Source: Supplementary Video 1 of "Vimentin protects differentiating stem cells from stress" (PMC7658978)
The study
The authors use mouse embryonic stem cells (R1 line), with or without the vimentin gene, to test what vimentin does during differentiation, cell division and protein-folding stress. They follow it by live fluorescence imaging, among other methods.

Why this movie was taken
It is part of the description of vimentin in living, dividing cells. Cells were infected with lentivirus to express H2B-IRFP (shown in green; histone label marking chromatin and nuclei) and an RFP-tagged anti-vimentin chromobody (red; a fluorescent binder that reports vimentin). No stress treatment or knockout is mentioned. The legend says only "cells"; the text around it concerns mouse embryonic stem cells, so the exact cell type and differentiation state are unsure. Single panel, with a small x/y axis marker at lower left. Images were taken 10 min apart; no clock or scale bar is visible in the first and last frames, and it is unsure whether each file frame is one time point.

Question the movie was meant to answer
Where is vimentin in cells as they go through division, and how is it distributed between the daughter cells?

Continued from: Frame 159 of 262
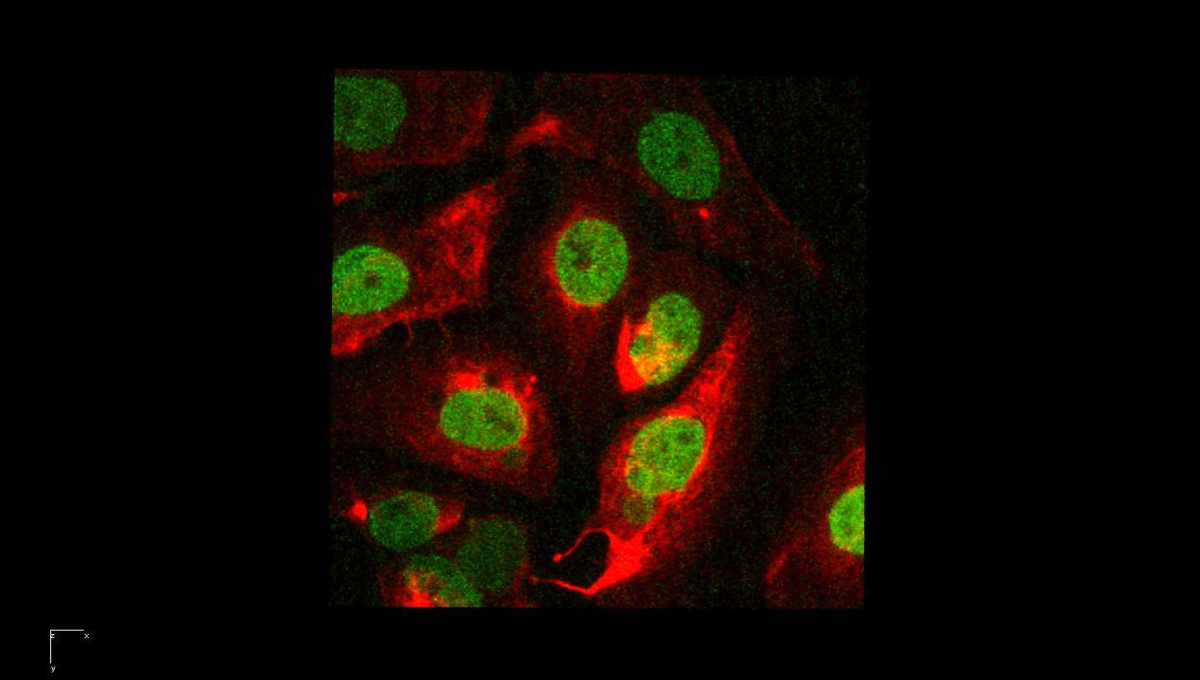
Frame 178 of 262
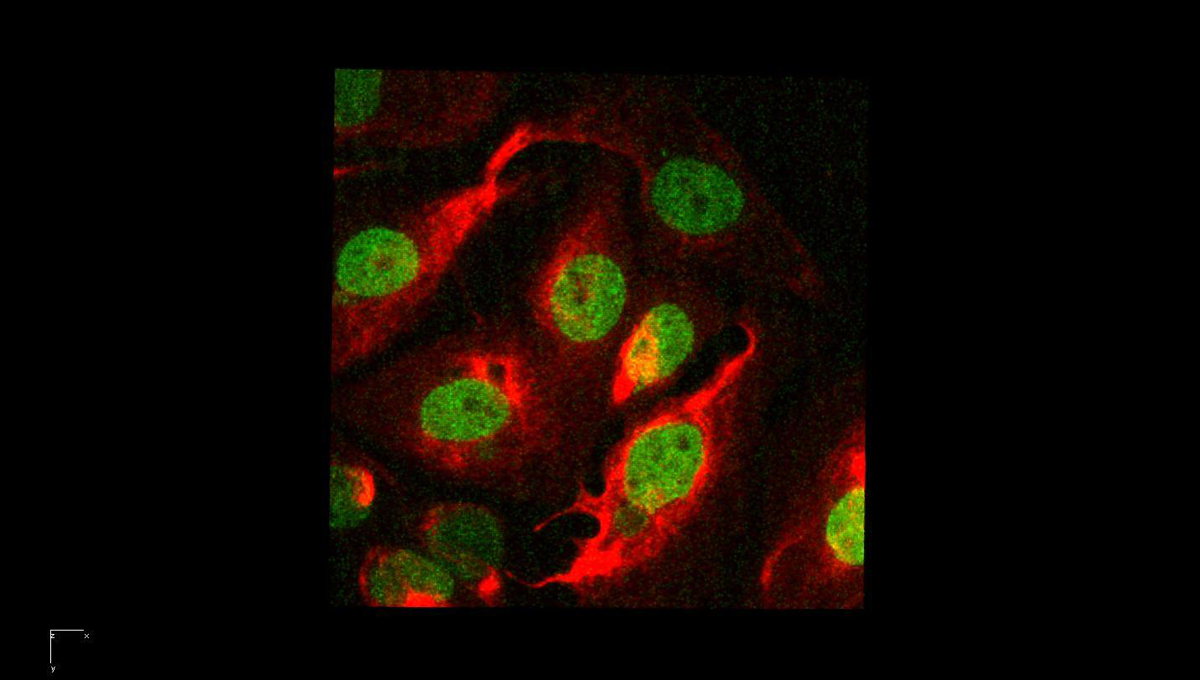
No cell divides in this interval; interphase cells are reshaping vimentin along retracting margins. In the uppermost right cell, a thin arc appears, then thickens along the newly concave edge between the nucleus and a distant vimentin mass. The mass stretches until it meets the left-edge cell's process, which has itself narrowed and brightened. A margin pulled between attachments probably sweeps existing filaments into a cable; overlap alone cannot show that the two cells adhere.

The lower right central daughter does the same at both ends: its upper arm thins to a hooked tip, while one lower process loses its loop and straightens from a shifted base. Renewed tension would explain this, so the slackness seen earlier was temporary.

In the left central cell, vimentin closes further around the vacuole-like space, possibly an organelle or inclusion being caged.

The formerly vimentin-poor lower-edge daughter migrates partly out of the field with a dense juxtanuclear patch behind its nucleus, so its recovery persists.

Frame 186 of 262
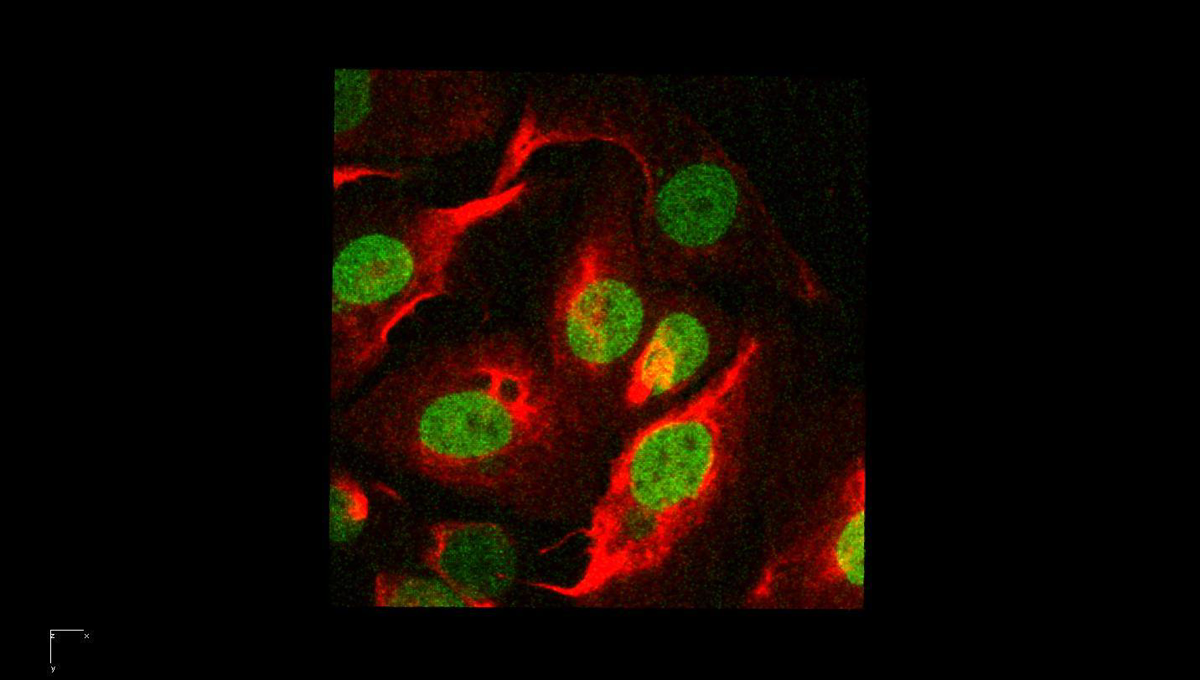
The left-edge cell and the uppermost right cell slide past each other, each keeping its own vimentin. Their dense processes look end-to-end for most of the interval; over the last few images they resolve into two, the left-edge cell's tapered spur running on past while the other cell's tip rests against its flank. Two separate tips mean they are overlapping or loosely adherent neighbours rather than cells sharing a bridge, although they have not yet parted. As the left-edge cell's opposite margin becomes concave, a bright vimentin cable appears along it within a few images, which supports the idea that retracting edges sweep existing filaments into bundles; this is too fast to need much new synthesis.

In the lower right central daughter, the upper arm's hooked tip has straightened, probably after letting go of an attachment.

In the cell beside the upper right daughter, which is the vimentin-poor central sister, vimentin shifts from a lateral crescent to a peak behind the nucleus as the nucleus moves away, so polarity is again being reset in interphase. The left central cell's vimentin now nearly rings the vacuole-like space, strengthening the caging interpretation.

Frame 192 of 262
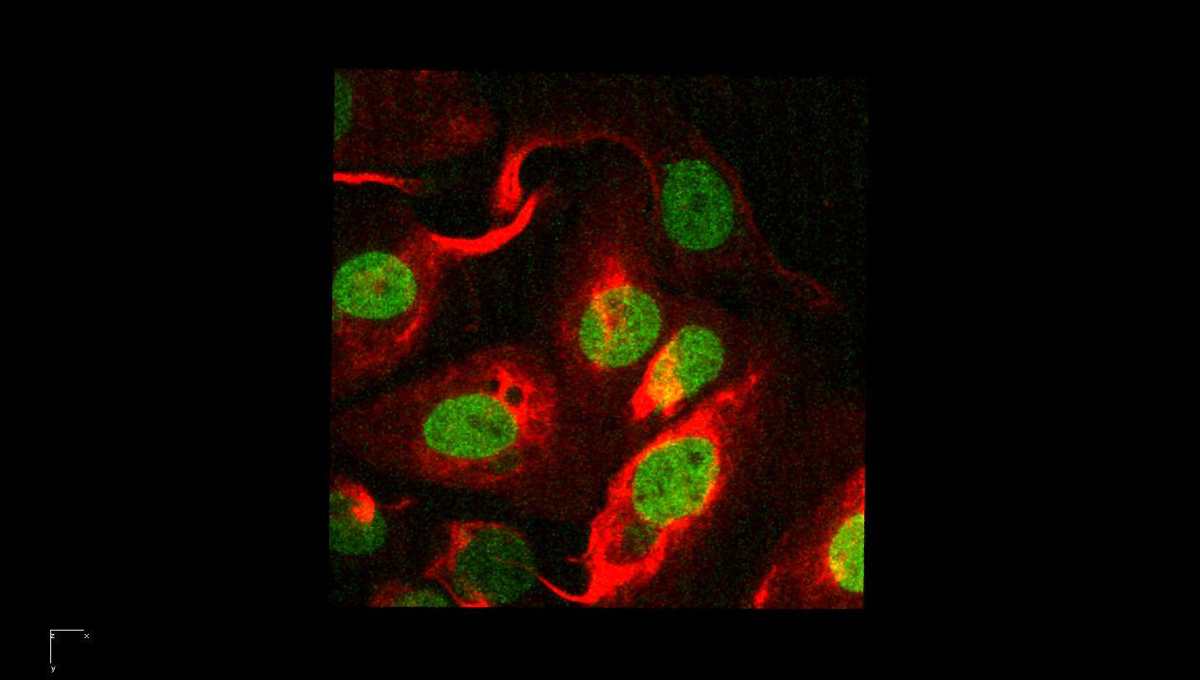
No cell divides; vimentin bundles track cell-edge tension and are reversible. In the left-edge cell, the process facing the uppermost right cell gradually becomes concave as its vimentin tightens into a smooth, curved cable. Over the same images the opposite margin loses its concavity, and the cable there thins and largely disperses. That pairing supports edge retraction gathering existing filaments and spreading releasing them, within about an hour if each frame is one time point.

The uppermost right cell's dense mass shortens, thickens and bends into a hook. Its tip stays against or across the left-edge cell's spur while the two vimentin bundles remain distinct, so weak adhesion or overlap of two cells continues.

The lower right central daughter pulls in one thin process to a stub, while the other still holds, its tip lying across a dimly labelled nucleus near the lower edge. Its dim H2B body now sits in a clearer pocket bordered by vimentin. In the left central cell, vimentin strands separate two vacuole-like spaces, so any caging is not limited to one object.

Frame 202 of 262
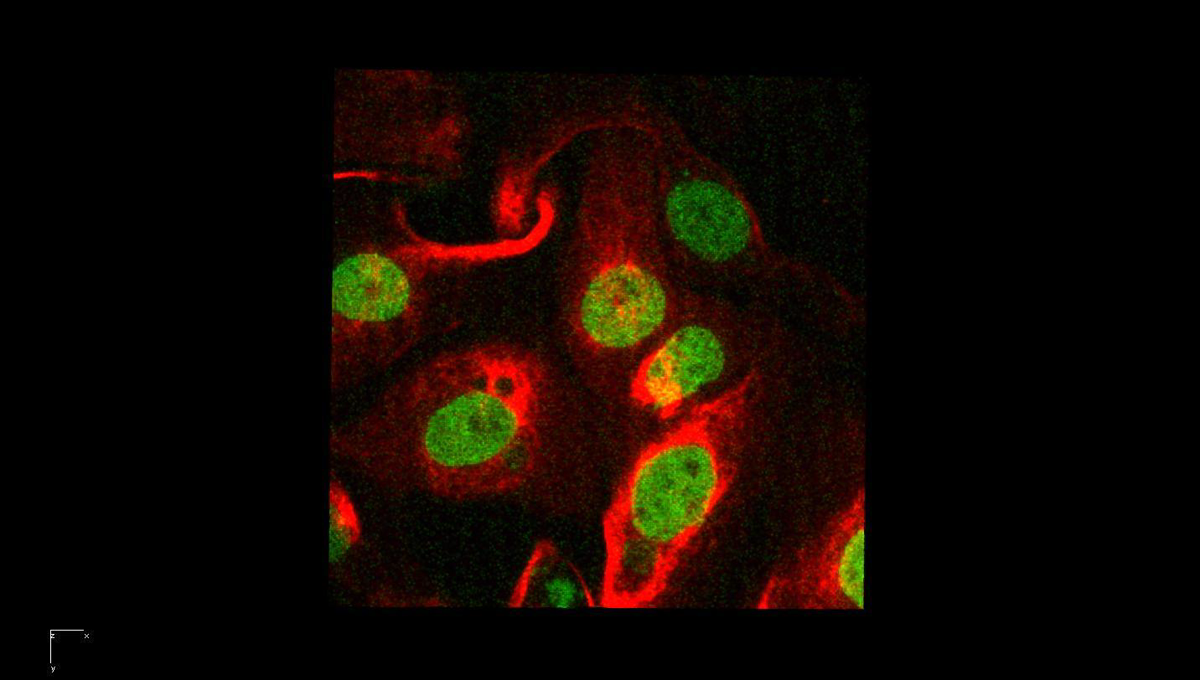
A lower-edge cell has just entered mitosis. Its large, dim H2B nucleus stayed interphase-like until late in the interval; its chromatin then coarsened into clumps in one image and collapsed into a small, brighter, irregular cluster in the next. That order of events fits chromosome condensation better than pyknosis, although the field boundary hides part of the cell. Beforehand, its crumpled vimentin folds smoothed into an arc over one side of the nucleus; now bundles line both flanks and meet at an apex, leaving the chromatin region relatively clear, as in earlier divisions. The lower right central daughter's thin process lay across this nucleus and runs into one of those flanks, so part of that line may belong to the neighbour.

Elsewhere, the left-edge cell's cable lengthens along a deepening concave margin and its tip curls, while the uppermost right cell's facing mass loosens, so their tensions are not simply coupled. In the cell beside the upper right daughter, the vimentin peak disperses around and across the nucleus as a faint sheet extends toward the uppermost right cell, consistent with spreading releasing bundled filaments.

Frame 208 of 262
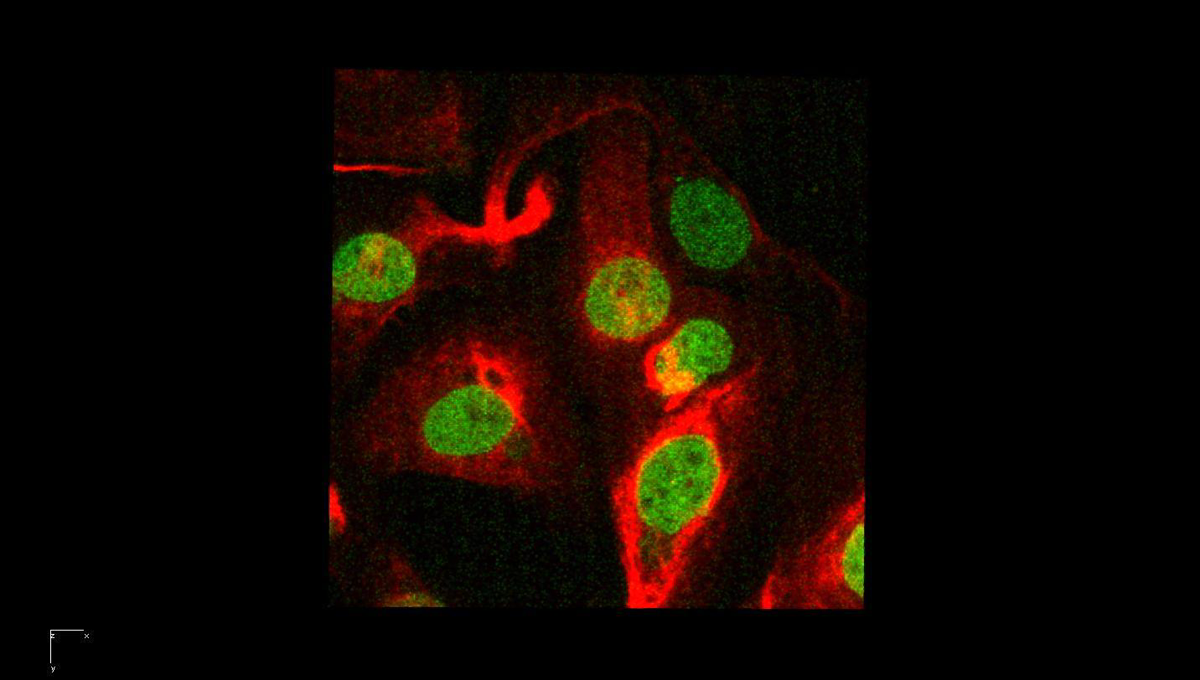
The lower-edge mitotic cell has withdrawn from the field, so this interval cannot show how its vimentin was shared. Its flanking bundles and chromatin dropped below the boundary within an image or two. A compact H2B cluster briefly reappeared there, which fits a rounded cell still with condensed chromosomes or a new daughter, without excluding pyknosis.

The uppermost right cell now extends its vimentin-rich process across the left-edge cell's cable. Its loosened mass lengthens, narrows and reaches the cable, then a short tip emerges on the far side. That makes overlap of two cells the better reading of their earlier contact, though adhesion may coexist. Meanwhile the left-edge cell's concave margin fills in near its body, while its smooth cable shortens and thickens toward the tip, probably as filaments are packed into a retracting process.

The lower right central daughter draws its rear into a narrower point, with vimentin still along both flanks. The left central cell's vimentin still borders its larger vacuole-like space, but the broad mass around it has thinned.

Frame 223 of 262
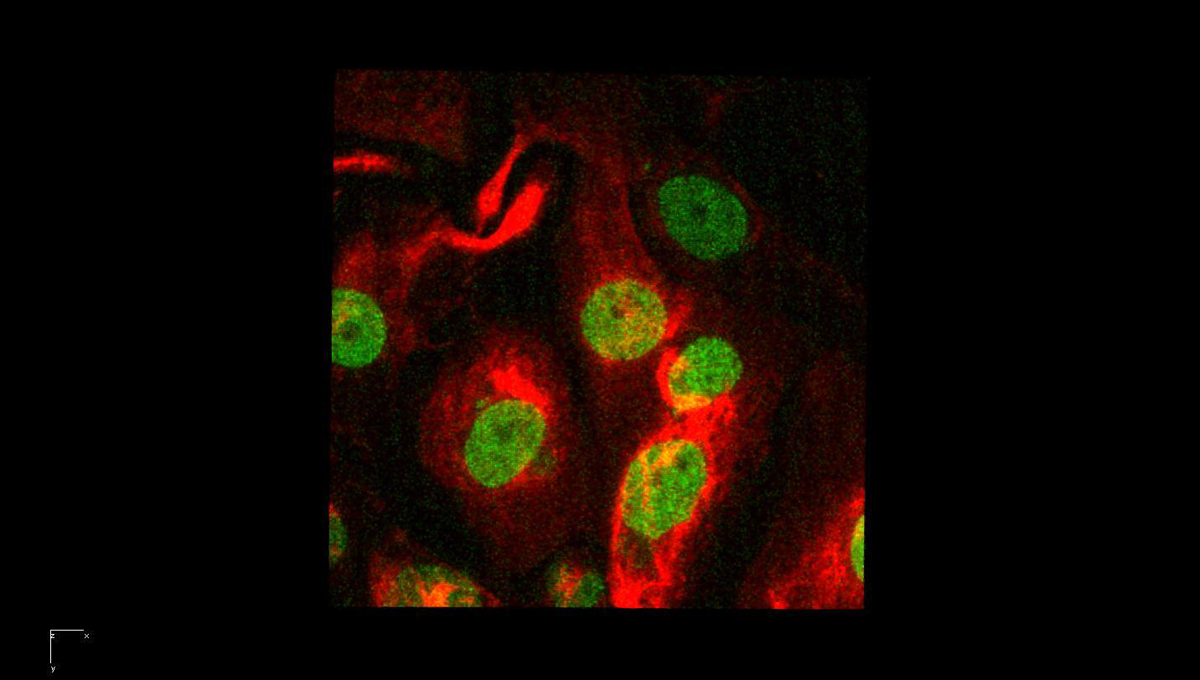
The left central cell is closing its vimentin cage into a dense juxtanuclear cap. Through most of the interval vimentin still bordered the vacuole-like spaces; then they vanished within a few images as the nucleus tilted and the cell spread into the empty area below. As they went, a small H2B-positive body appeared near the same nuclear edge. The inclusions may have been expelled, emptied or covered, or have left focus, and the body could be their remnant or a separate bleb or micronucleus, so caging need not end in clearance.

The lower right central daughter's pointed rear broadens, while vimentin strands progressively appear across its nucleus, probably over its surface or in a groove. Its filaments are again being redistributed without division.

A small, compact nucleus with vimentin on one side enters beside this cell and drifts away. It can be followed back along the field boundary almost to where the mitotic cell left, and it stays smooth and intact as it comes into view, so it is probably one of that cell's daughters. Its sister cannot be identified, so the vimentin shares cannot be compared.

The process crossing the left-edge cell's cable draws back into a clump joined by a thread. A brighter sheet from the cell beside the upper right daughter now underlies its arch; the arch earlier led to the uppermost right cell, but overlap hides where it joins now.

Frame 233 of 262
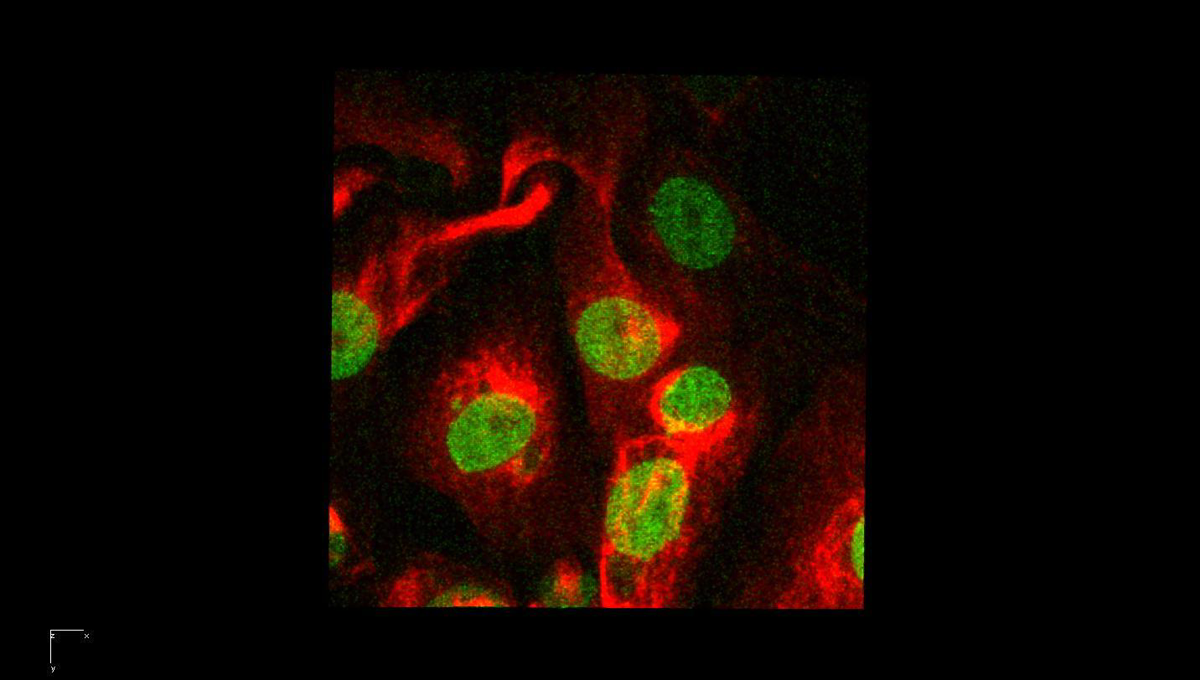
No cell divides; interphase cells are again converting retracting edges into vimentin bundles. The left-edge cell gives up its attachments toward the left central cell: its ragged margin narrows to a few short spikes, probably retraction fibres, then becomes smooth and lined with vimentin. Its bent cable straightens and lengthens over the same period, as expected if the withdrawing body pulls on a still-anchored tip.

A vimentin line sharpens along the concave boundary between the cell beside the upper right daughter and the uppermost right cell, continuous with the arched process meeting that cable. The two margins lie too close together here to say which cell owns the line. The process's clump spreads back toward the arch, leaving a narrow tip.

The left central cell's dense cap loosens into radiating fibrils as the nucleus tilts. Vimentin also rims the larger dim H2B body, so caging may continue there, while the small H2B-positive body persists on the opposite side of the nucleus. In the lower right central daughter, a vimentin-framed gap opens late between nucleus and upper arm, probably because the nucleus moves within a persistent cage.

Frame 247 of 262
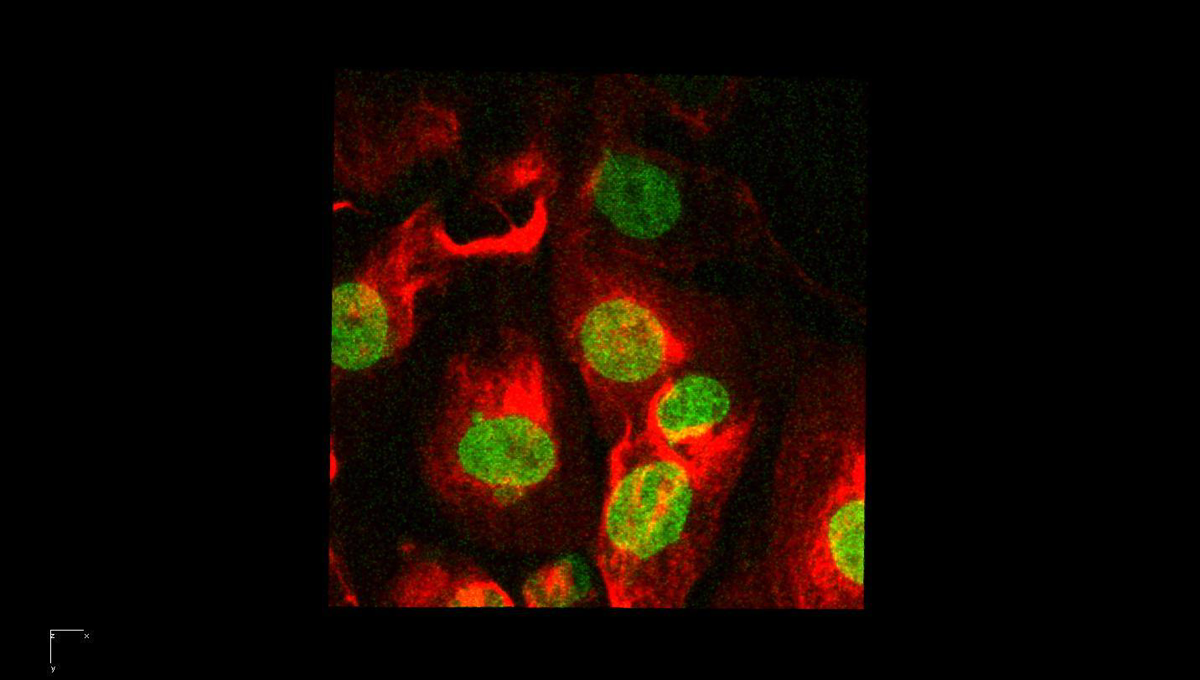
No cell divides; the left-edge cell shows both how quickly edge bundles form and disperse and how a long cable outlasts them. As its lower margin turns sharply concave, vimentin lines it within a few images, then loosens as the margin becomes irregular and fills in. Meanwhile its nucleus moves toward the long cable, which bows and narrows almost to a break at its base. The advancing body has probably relieved the cable's tension while its far end is still held, leaving bundled filaments that are slow to disperse.

The arch beside the uppermost right cell disappears, leaving a clump tied to the cable by fine strands; the clump could be a pinched-off or out-of-focus process. The line on the boundary next to it bends into a corner round the uppermost right nucleus, which suggests it is that cell's own edge, then fades as the nucleus advances toward it.

The left central nucleus rotates while vimentin regathers into a dense cap. In the lower right daughter, the frame strand disappears late, so the cage I called persistent is labile.

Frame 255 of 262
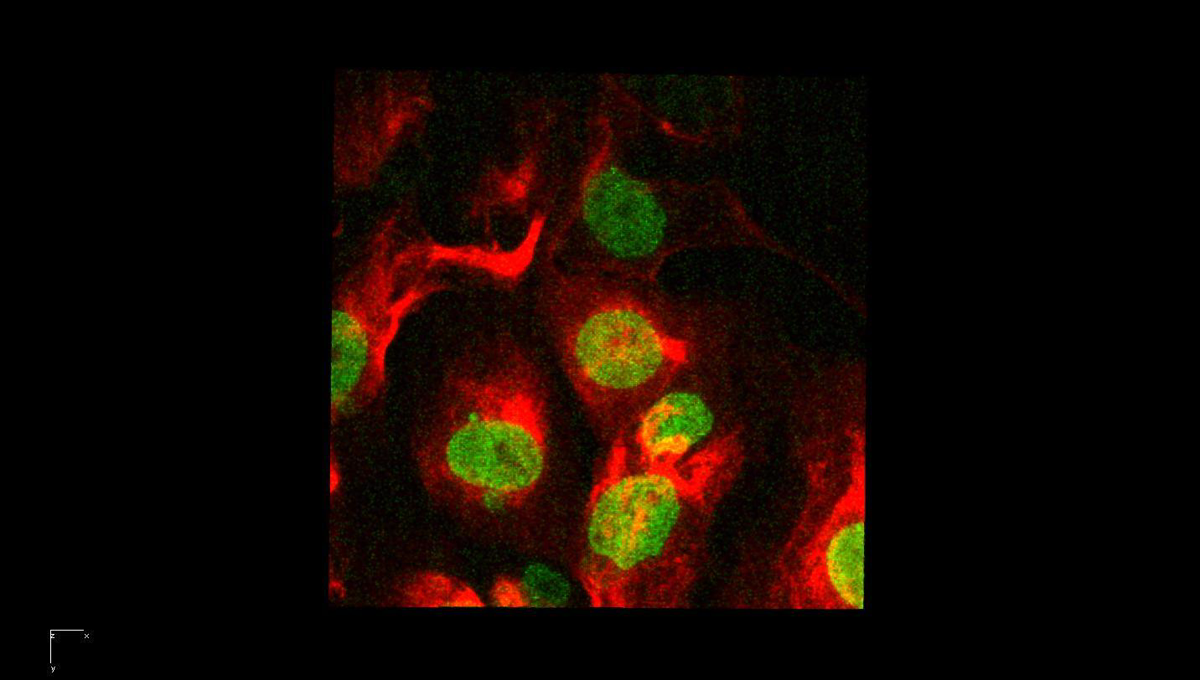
No cell divides; the left-edge cell has put its long vimentin cable back under tension. Its nucleus reverses direction, moving away from the cable and partly out of the field, while the cable's narrowed base lengthens, straightens and becomes clearly continuous with the cell body. The slackening I described was therefore temporary, and the far end is probably still held. On the margin facing the left central cell, scattered vimentin first gathers into a short, jagged strand, then into a smooth cable along a deepening concavity, as expected if a retracting edge sweeps existing filaments together.

The uppermost right cell and the cell beside the upper right daughter draw apart on one side: a gap widens late between them, edged by thin vimentin. The uppermost nucleus elongates toward a narrow extension where vimentin is becoming denser, probably because the cell is being stretched along that axis.

The upper right daughter's crescent spreads across its nucleus, which has probably rotated or slid beneath it.

